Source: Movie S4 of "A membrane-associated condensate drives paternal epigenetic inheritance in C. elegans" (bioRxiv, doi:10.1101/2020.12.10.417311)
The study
The authors ask whether small-RNA-binding Argonaute proteins can be passed on through sperm, although much of the cytoplasm is discarded as sperm form. They tag proteins at their endogenous genes and image developing sperm cells dissected from males, in normal and mutant worms.

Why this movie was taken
It follows one isolated male-derived spermatocyte lacking SPE-10, a sperm-specific enzyme that attaches the lipid palmitate to proteins. The only marker is GFP::3xFLAG::WAGO-3, a tagged Argonaute protein, shown in greyscale (brighter means more WAGO-3). No membrane or DNA marker is shown, so cell outline and organelles cannot be named from the image. Single panel; each frame is a confocal maximum intensity projection, so depth is flattened. Live imaging was on a spinning disk microscope at 20°C. The printed clock runs from 0 to 60 min over 13 frames (about 5 min apart if evenly spaced). Scale bar 4 µm.

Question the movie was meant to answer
Without SPE-10, how is the WAGO-3 signal distributed in the spermatocyte, and does its shape, number or position change over time?

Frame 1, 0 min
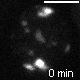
This male germ cell holds WAGO-3, an Argonaute that binds small RNAs guiding gene silencing, at a stage when its contents must soon be sorted. In normal C. elegans, spermatids bud away from a residual body, keeping mitochondria and fibrous body-membranous organelles (FB-MOs) while ribosomes, tubulin and actin are left behind (PMC6485759), so what a sperm inherits depends on entering the buds. FB-MOs carry major sperm protein, and without the palmitoyltransferase SPE-10 the fibrous bodies come off their membranes and that sorting fails (PMC13645734). WAGO-3 shares germ granules with PEI-1. Whether these granules are held by FB-MOs, mitochondria or both is not settled by this marker, but losing SPE-10 tests whether palmitate-dependent membrane contacts shape them.

At the start, WAGO-3 is condensed and very unevenly shared. Two intense bodies, each about 1 µm across, lie 6 µm apart near opposite edges of a faint haze that suggests a cell about 7 µm wide. One is lobed, with a core and an adjoining patch; the other is rounder, with a separate neighbour. About six dimmer assemblies lie between them. A normal spermatocyte with the same tag instead spreads WAGO-3 over roughly fifty small foci, with only a few bright ones. WAGO-3 thus still assembles without SPE-10, but here into fewer, more dominant bodies. This cell is also smaller than the normal one, so a difference in stage could contribute. The large bodies could be fused or clustered granules, which projection cannot separate.

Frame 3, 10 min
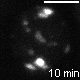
The cell keeps WAGO-3 in the same set of assemblies for these ten minutes, with no fusion, splitting or dispersal. The lobed and round bodies come slightly closer, from 6.0 to 5.8 µm apart, while most spacings among the dimmer foci change by less than 0.1 µm. The small approach could be the cell contracting or tilting, since neither body gathers the foci beside it. A spindle in anaphase would do the opposite: in normal male meiosis the poles move from about 4 to more than 8 µm apart within 3-9 minutes (PMC7101234). The two bodies are therefore not riding on separating poles in this window, although the cell could be before, between or past its divisions.

The WAGO-3 patches beside each large body neither merge into it nor round up. Freely touching liquid droplets often relax within minutes, so these patches may be stiff, tethered to organelles, or simply separated in depth. That makes clustering at least as plausible as complete fusion. Without SPE-10, WAGO-3 assemblies are stable on this timescale, but their attachment to membranes cannot be judged from this marker alone.

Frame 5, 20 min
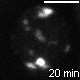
The cell still holds WAGO-3 in the same assemblies after 20 minutes, and the two large bodies stay 5.8 µm apart, so the earlier approach has paused. In the lobed body the notch between core and patch is shallow here, but it was just as shallow at 10 minutes and deeper at 15. It fluctuates between images and gives no evidence that the two parts are coalescing. The round body keeps its neighbour as a separate assembly.

The clearest movement is in the pair of small foci beside the lobed body, which have drawn together from about 0.86 to 0.80 µm while remaining resolvable. A shared support that is shortening, a slight tilt, or local attraction between granules could each do this. The small focus nearest the round body is about as bright as at the start, so WAGO-3 has not drained from it. The central patch stays elongated, which suggests a stiff or tethered assembly rather than a freely relaxing droplet.

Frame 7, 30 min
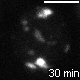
The cell still keeps WAGO-3 in the same separate assemblies at 30 minutes, with the two large bodies about 5.7 µm apart and no focus gained or lost. The core and patch of the lobed body remain distinguishable, and the patch is ragged rather than rounding up, as expected for a cluster of granules or a stiff body.

The two small foci beside the lobed body continue to draw together, now 0.75 µm apart, and their brightness is evening out: the brighter one has dimmed slightly while its partner has brightened slightly. Bleaching alone cannot brighten a focus, so either the pair is turning in depth or some WAGO-3 is passing between them.

The outlying focus on the far side of the cell is roughly a fifth dimmer than at the start, but the central patch has not dimmed and the focus nearest the round body has changed little. The surrounding cytoplasm also stays at the same low level, so WAGO-3 is not visibly dissolving into it. Half an hour without net redistribution suggests that these assemblies are held in place, though not by what.

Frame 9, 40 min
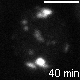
The cell keeps WAGO-3 in the same assemblies through 40 minutes, with the two large bodies 5.7 µm apart and the weaker foci still between them. Those foci are not collected into the large bodies, so there is no clear coarsening, in which small condensates shrink as large ones grow, although saturated cores would hide a small gain.

The two small foci beside the lobed body are now about 0.72 µm apart, closer than at the start, and almost equally bright, yet they have not fused. The side extension of the round body shows a small knob, as it did at 10 minutes but not at 35. Such a brief appearance cannot tell a separate granule from a loose fringe seen at a slightly different angle.

A normal spermatocyte filmed with the same tag also keeps its many small foci nearly in place for these 40 minutes. Stillness is therefore not peculiar to this mutant cell, and does not by itself mean that losing SPE-10 has stalled it. Both cells may be at a stage before or between divisions, or may simply not progress after dissection.

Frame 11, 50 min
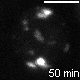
The cell still does not redistribute WAGO-3: at 50 minutes the two large bodies are a little under 5.7 µm apart, and the weaker foci keep their places. The two small foci beside the lobed body stop drawing together and hold at about 0.72 µm, still resolvable as two. They have come close without fusing, which fits stiff granules, separate tethers or a gap in depth. The neighbour of the round body also stays separate across a narrow dark gap.

The knob seen on the round body at 40 minutes has again given way to a dim, tapering skirt. WAGO-3 there may form a loose fringe, perhaps on membranes, though a tilt in depth would look similar.

The brightest core of the lobed body is smaller, and some faint foci are slightly dimmer while the central patch holds steady. Gradual bleaching is the simplest explanation for the losses, as foci in the normal cell also fade during imaging. Persistent, irregular assemblies continue to favour tethering or stiffness over free liquid mixing.

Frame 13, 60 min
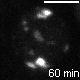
The cell ends the hour with WAGO-3 in essentially the same unequal assemblies, two dominant bodies about 5.6 µm apart with the fainter foci still in place. The two small foci beside the lobed body remain about 0.72 µm apart, so their earlier approach has stopped short of fusion. The round body looks slightly more angular, which a small rotation could produce, and its neighbour stays distinct.

Over the hour, the bodies have come about 0.4 µm closer while the haze marking the cell has narrowed by about 6%. Foci in the normal spermatocyte also draw closer by about 5% as its labelled area narrows. Slow shrinkage or change of shape of the dissected cell is therefore a better explanation than WAGO-3 migrating through the cytoplasm, although the unequal changes between pairs suggest some tilt too.

WAGO-3 neither dissolves, collects into one mass nor moves apart into budding spermatids, and the normal cell is just as still. The difference between the two lies in the assemblies themselves: a few large, irregular bodies here, many small foci there. Losing SPE-10 probably changes how WAGO-3 is gathered before filming begins, perhaps by loosening contacts that keep granules small and apart. One cell of each kind, possibly at different stages, cannot prove this, and whether the large bodies would end in the residual body is not shown.

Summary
During sperm formation in *C. elegans*, WAGO-3 must be sorted into budding spermatids to be inherited, and contacts between its granules and membranes probably help. In this spermatocyte without SPE-10, WAGO-3 is already condensed at 0 min into two intense bodies about 6 µm apart, one lobed and one rounder with a separate neighbour, plus an elongated dim central patch and several small foci. A normal spermatocyte with the same tag instead holds roughly fifty small foci.

The cell keeps its arrangement throughout the hour. The two bodies approach by about 0.4 µm, half of it in the first 10 min, as the labelled cell area narrows by about 6%; the normal cell narrows similarly. Two small foci beside the lobed body draw together from 0.88 to 0.72 µm by 40 min, become nearly equal in brightness, and then stay apart. Apparent notches and knobs on the large bodies come and go between images. Some faint foci dim, probably through bleaching, without clear growth of the large bodies, whose cores are saturated.

WAGO-3 assemblies therefore form and persist without SPE-10. The normal cell is equally still, so the likely effect of losing SPE-10 is on the size and number of assemblies rather than on their movement during this hour.

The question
Mostly answered for this cell. Without SPE-10, WAGO-3 is concentrated in two dominant assemblies near opposite edges of the cell and about six weaker ones; 0 min shows this clearly. Comparing 0, 30 and 60 min shows no lasting change in number and only modest changes in outline. Positions shift by a few tenths of a micrometre, without fusion into one mass, dispersal or visible sorting.

Comparison with the normal cell suggests that having few, large and irregular bodies is abnormal, but only one cell of each kind was compared and the mutant cell is smaller (about 7 against 9 µm), so stage could contribute. The movie does not show whether WAGO-3 has left membranes, or whether the large bodies would enter spermatids or the residual body. Those answers need stage-matched cells, membrane, mitochondrial and DNA markers, and evidence that the cell was still progressing.

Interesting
1. WAGO-3 is held in about ten assemblies here against roughly fifty in the normal cell. SPE-10 may keep granules small by attaching them to separate membranes, so that they cluster or fuse without it. The difference is clear, its cause uncertain. Counting foci in many stage-matched cells, and filming earlier stages, would show when the large bodies arise.

2. Large and small assemblies coexist for an hour without clear coarsening, but the two small foci approach by about 18%, more than the cell narrows, while the brighter dims and its partner brightens. Slow exchange or a turn in depth could explain this; confidence is low. Photobleaching one focus of such a pair would measure exchange.

3. The large bodies draw closer as the cell area narrows, and foci in the normal cell do the same. Shrinkage or change of shape after dissection is favoured over directed transport, with moderate confidence because changes differ between pairs and tilt may add to them. Tracking in three dimensions with a plasma membrane marker would distinguish these.

